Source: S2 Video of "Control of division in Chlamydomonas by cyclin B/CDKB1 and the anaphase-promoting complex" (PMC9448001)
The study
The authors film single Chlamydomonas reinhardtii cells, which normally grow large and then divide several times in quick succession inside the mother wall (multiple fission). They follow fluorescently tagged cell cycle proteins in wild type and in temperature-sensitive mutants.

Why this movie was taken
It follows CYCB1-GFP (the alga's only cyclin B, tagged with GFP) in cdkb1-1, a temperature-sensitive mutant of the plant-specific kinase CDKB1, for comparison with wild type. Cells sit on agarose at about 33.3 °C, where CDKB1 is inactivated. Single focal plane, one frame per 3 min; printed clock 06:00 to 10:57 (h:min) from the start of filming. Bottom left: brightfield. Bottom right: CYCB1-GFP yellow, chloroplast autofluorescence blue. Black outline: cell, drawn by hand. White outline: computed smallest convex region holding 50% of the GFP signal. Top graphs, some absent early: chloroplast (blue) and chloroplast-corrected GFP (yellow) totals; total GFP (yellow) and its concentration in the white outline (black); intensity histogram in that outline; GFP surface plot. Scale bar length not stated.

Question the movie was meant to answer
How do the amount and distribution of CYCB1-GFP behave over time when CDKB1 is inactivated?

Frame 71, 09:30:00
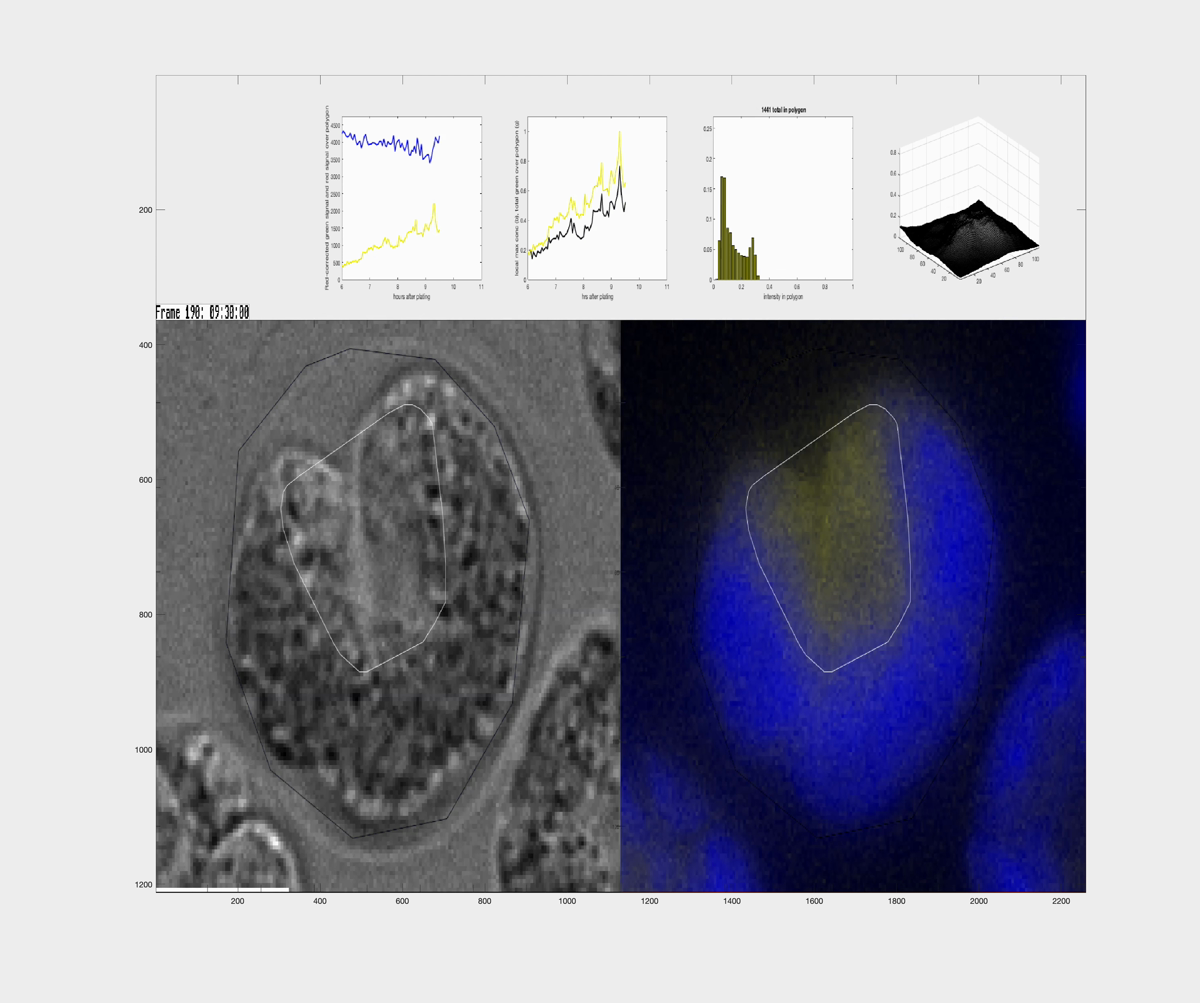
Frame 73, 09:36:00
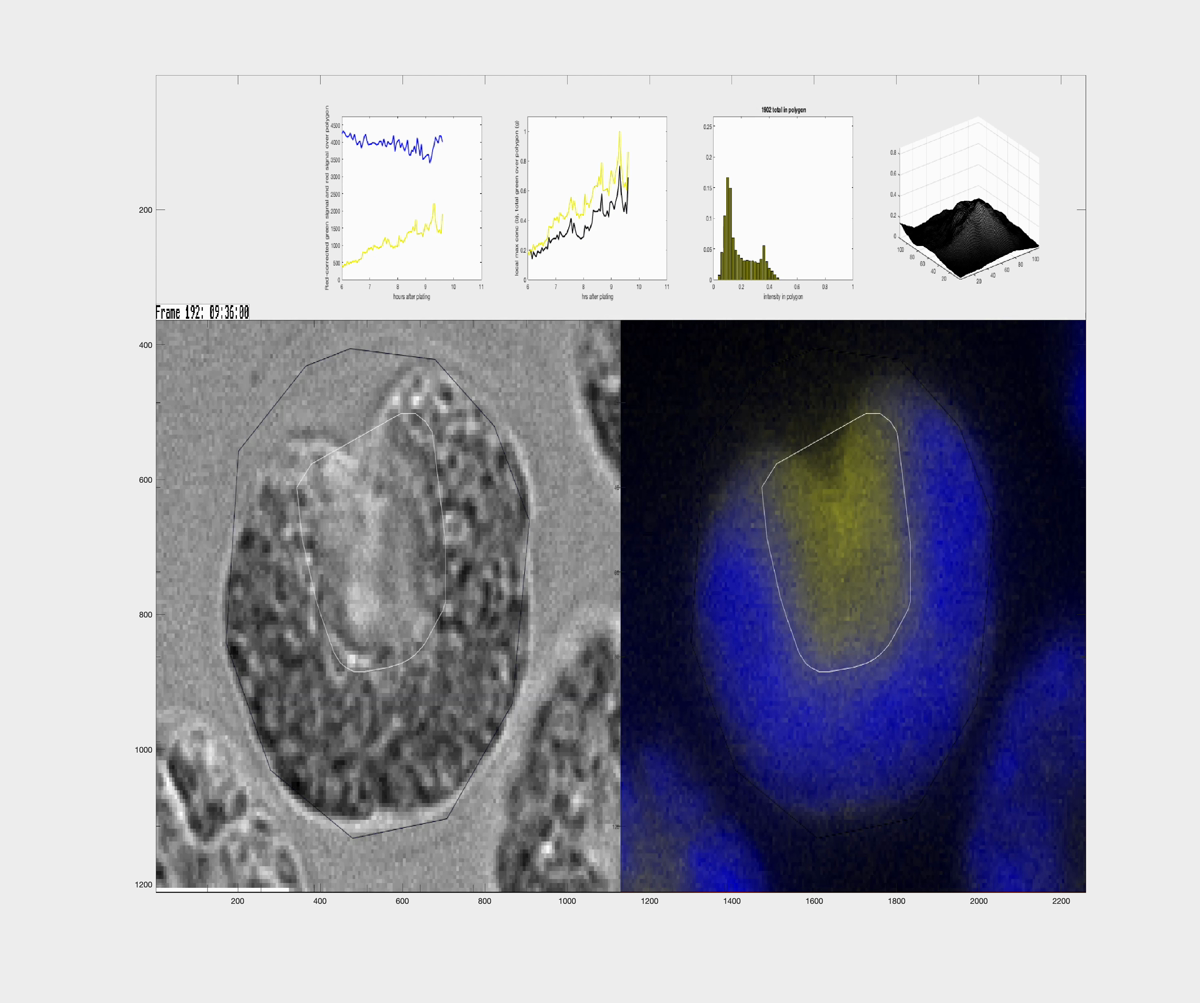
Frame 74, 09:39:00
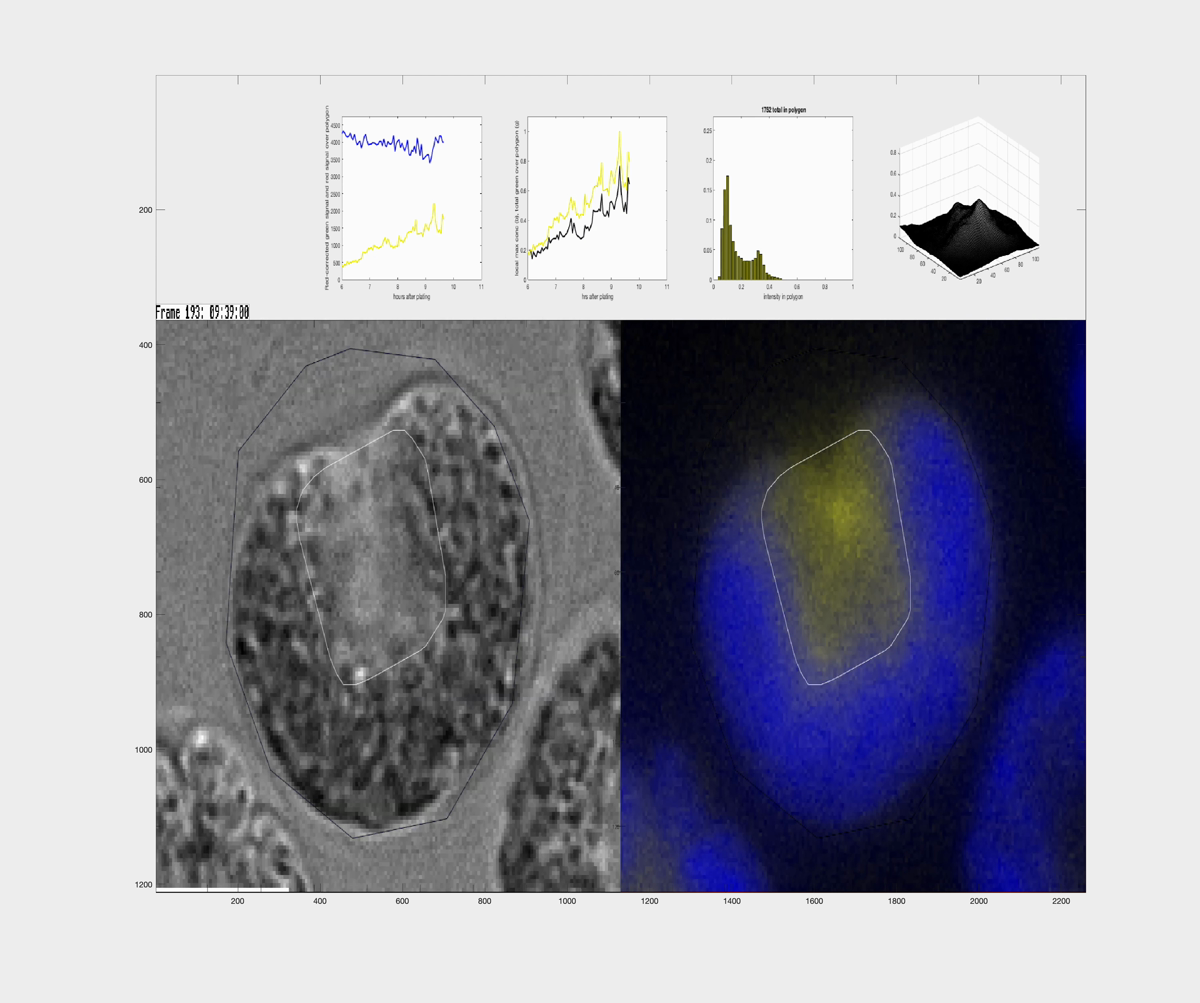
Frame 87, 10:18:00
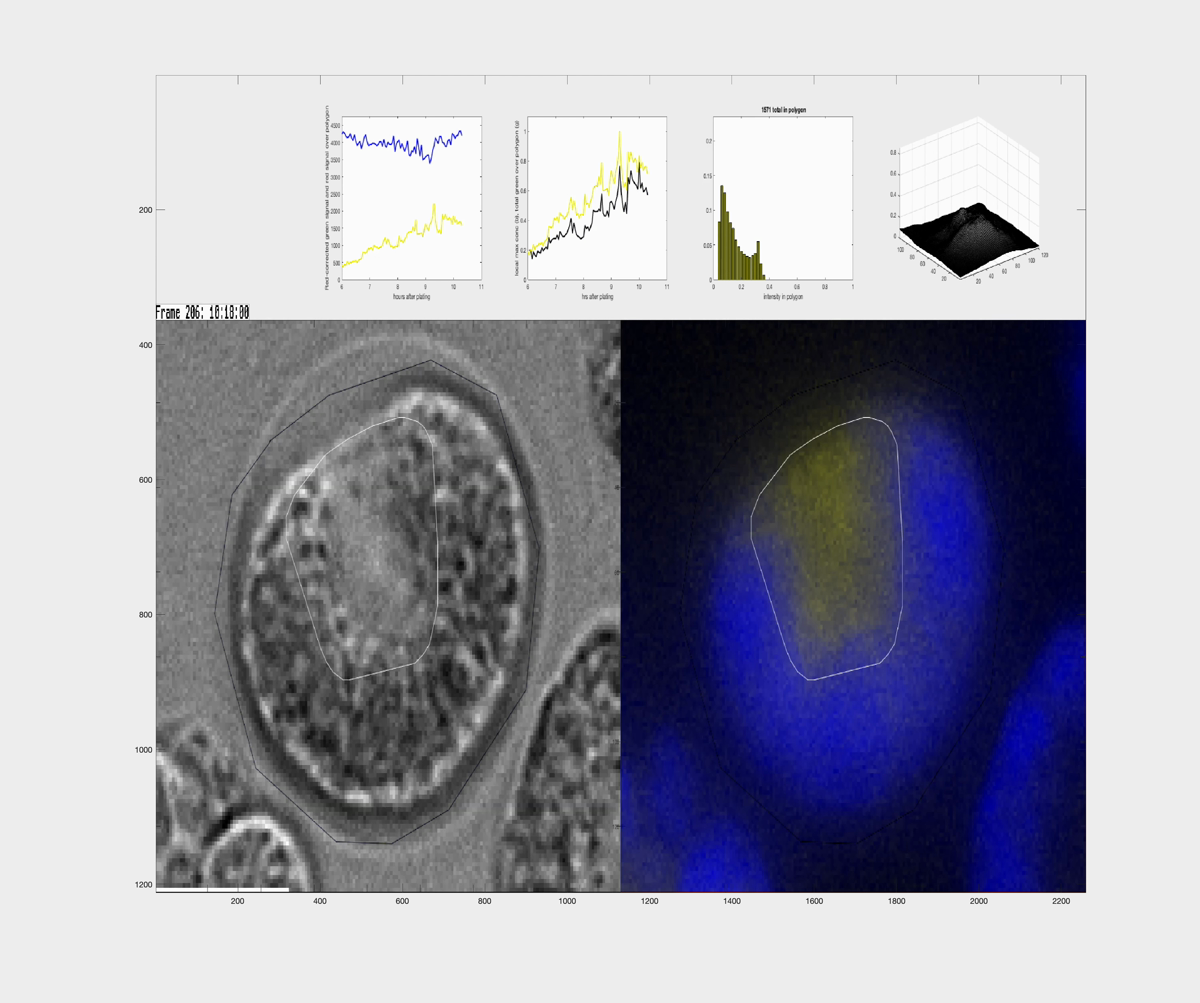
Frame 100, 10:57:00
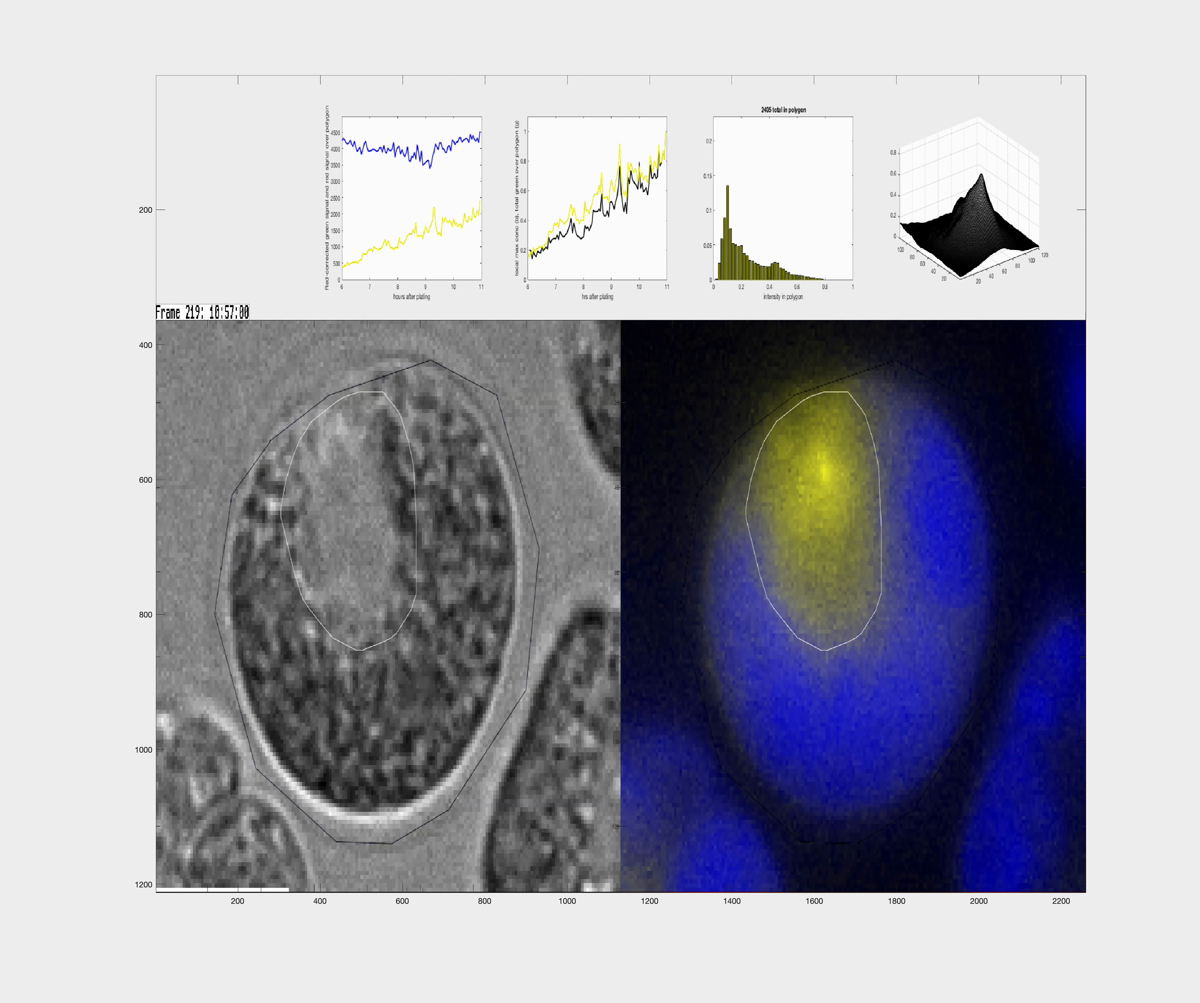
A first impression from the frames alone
CYCB1-GFP sometimes shows two neighbouring anterior foci although CDKB1 is inactivated. Frames: a bright CYCB1 focus has a weaker partner at 09:42-09:48 (frame 77), and a fainter spot lies beside the focus again around frames 88-91. In frame 94 one focus dominates. Knowledge (from memory of work on this alga, to be verified): cyclin B gathers near the future spindle poles just before the spindle forms, and the splitting of polar foci is reported to need CDKB1. Inference: if these are poles or basal-body pairs, either some separation occurs without full CDKB1 activity (or with residual mutant activity), or the cell begins separating its poles and fails to complete it. Two spots within one nucleus, such as nucleolar or chromatin foci, or noise would also fit.

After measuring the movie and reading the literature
Paired cyclin B spots in a kinase mutant
In one algal cell whose division kinase CDKB1 had been heat-inactivated, tagged cyclin B gathered in a bright spot at the front of the cell, at times with a second spot close beside it, but the two were never as far apart as at wild-type spindle poles.

What these spots are cannot be tested here: CYCB1-GFP in cdkb1-1 was filmed without a pole marker and in one plane. What can be checked is whether two spots exist and how they are spaced.

Without CDKB1 activity, Chlamydomonas cells make cyclin B but form no spindle. In this cell two anterior maxima stand above every control peak in 2 of 26 frames, 75 and 76 (z 9.8 and 9.0; 10.9 and 7.8). In eight more frames a strong spot has a weak partner (z 3.2-5.4), which taken alone could be local texture. Pooling seven of those frames supports a partner to the right of the main spot: mean maximum 4.31 against at most 2.82 in 2,000 random windows, and right above left in 7 of 7. Three things weaken this. Frames and side were chosen after looking, the random windows lack the skirt of the main spot, and in the aligned average no partner stands out (1.9 against a far-field maximum of 2.38). The early pair is thus firm; the later one is probable, with a wandering position. There is no peak in the chloroplast channel, though small dips lie at some partners. Between, the pair is gone for frames 78-87, and later it merges into a blob; focus may cause both.

The spacing does not resemble wild-type separated poles. After correcting a 1.6-fold vertical stretch, the spots lie 18-30 horizontal pixels apart, about a tenth of the cell width or less. It rises from 19 to 28 over frames 75-77, then shows no trend, and the axis turns. In one wild-type cell, CYCB1 foci beside the EB1 poles lie 19-24 pixels apart, about 0.4 of the cell width.

My best reading, at about 0.45, is CYCB1 at an unseparated anterior organising region. It rests on position: arrested cycb1-5 cells keep an anterior EB1 focus, and wild-type CYCB1 visits the poles. An irregular single body in shifting focus or nuclear domains remain open. Residual-kinase separation is unlikely, since mutant CYCB1 immunoprecipitates had no detectable kinase activity, though that is a population assay.

The passages read in the paper describe no focus in this mutant, but S3 Fig shows one in another cell: focus in 2 of 2 cells shown, pair in 1 of 2. The nearest opened paper outside the source has fission yeast cyclin B at the pole body before mitosis. What is left as new is the close pair, in one cell. Z-stacks with centrin or EB1 in many cdkb1-1 cells would decide what it is.

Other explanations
1) One irregular or elongated focus, or its strands, moving through a single focal plane, about 0.25. For: spots vanish in 78-87 and 92, merge into a blob in 95 and 98-100, and the partner position wanders. Against: valleys in 75, 76, 89, 91.
2) Domains inside the nucleus (chromatin, nucleolus), about 0.2. For: CYCB1 is presumed nuclear. Against: spots lie at y 470-515, anterior to a brightfield-bright oval at y ~540-640 that may be the nuclear or nucleolar region (by eye).
3) Abortive pole separation from residual CDKB1 activity, about 0.05. For: spacing 19, 22, 28 px in 75-77. Against: three points only, no later trend; kinase activity undetectable in cdkb1-1 CYCB1 immunoprecipitates.
4) Noise, subtraction, autofluorescence or aggregates, about 0.05. Noise is excluded for 75-76. Compact GFP-channel dots occur in S9, so such a dot is not excluded for 88-94.

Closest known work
PMC9448001 (source, opened): same protein at two polar foci in wild type; there CDKB1 is active, spacing is wide and the stage lasts minutes. S3 Fig shows the mutant focus without comment. PMC7063568 (opened, passages): fission yeast cyclin B (Cdc13) is enriched at the spindle pole body in G2, via its hydrophobic patch; other organism, and the passages read do not test loss of the partner kinase. PMC11554571, PMC8081180 and PMC2865516: abstracts only in search results, not opened; related to centrosomal cyclin, Chlamydomonas replication mutants and B-cyclin/CDK in yeast pole separation. Left as new: only the close, unseparated CYCB1 pair in one cdkb1-1 cell.

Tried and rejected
Three failed detection attempts were discarded: the first locked on the hull mask, one on axis labels, one returned no output. A fixed-position partner was tested by aligned averaging and not found (1.9 against a far-field maximum of 2.38). Chloroplast bleed-through was rejected as a cause of peaks; small dips at partners remain. Scale-bar measurement failed, so spacing is given in cell widths. A brightfield Laplacian did not explain which frames show spots, but it is a weak proxy for fluorescence focus. Not run: the spot detector on S1, and any count in S3 Fig. Five literature searches gave no report of CYCB1 foci in a CDKB mutant.

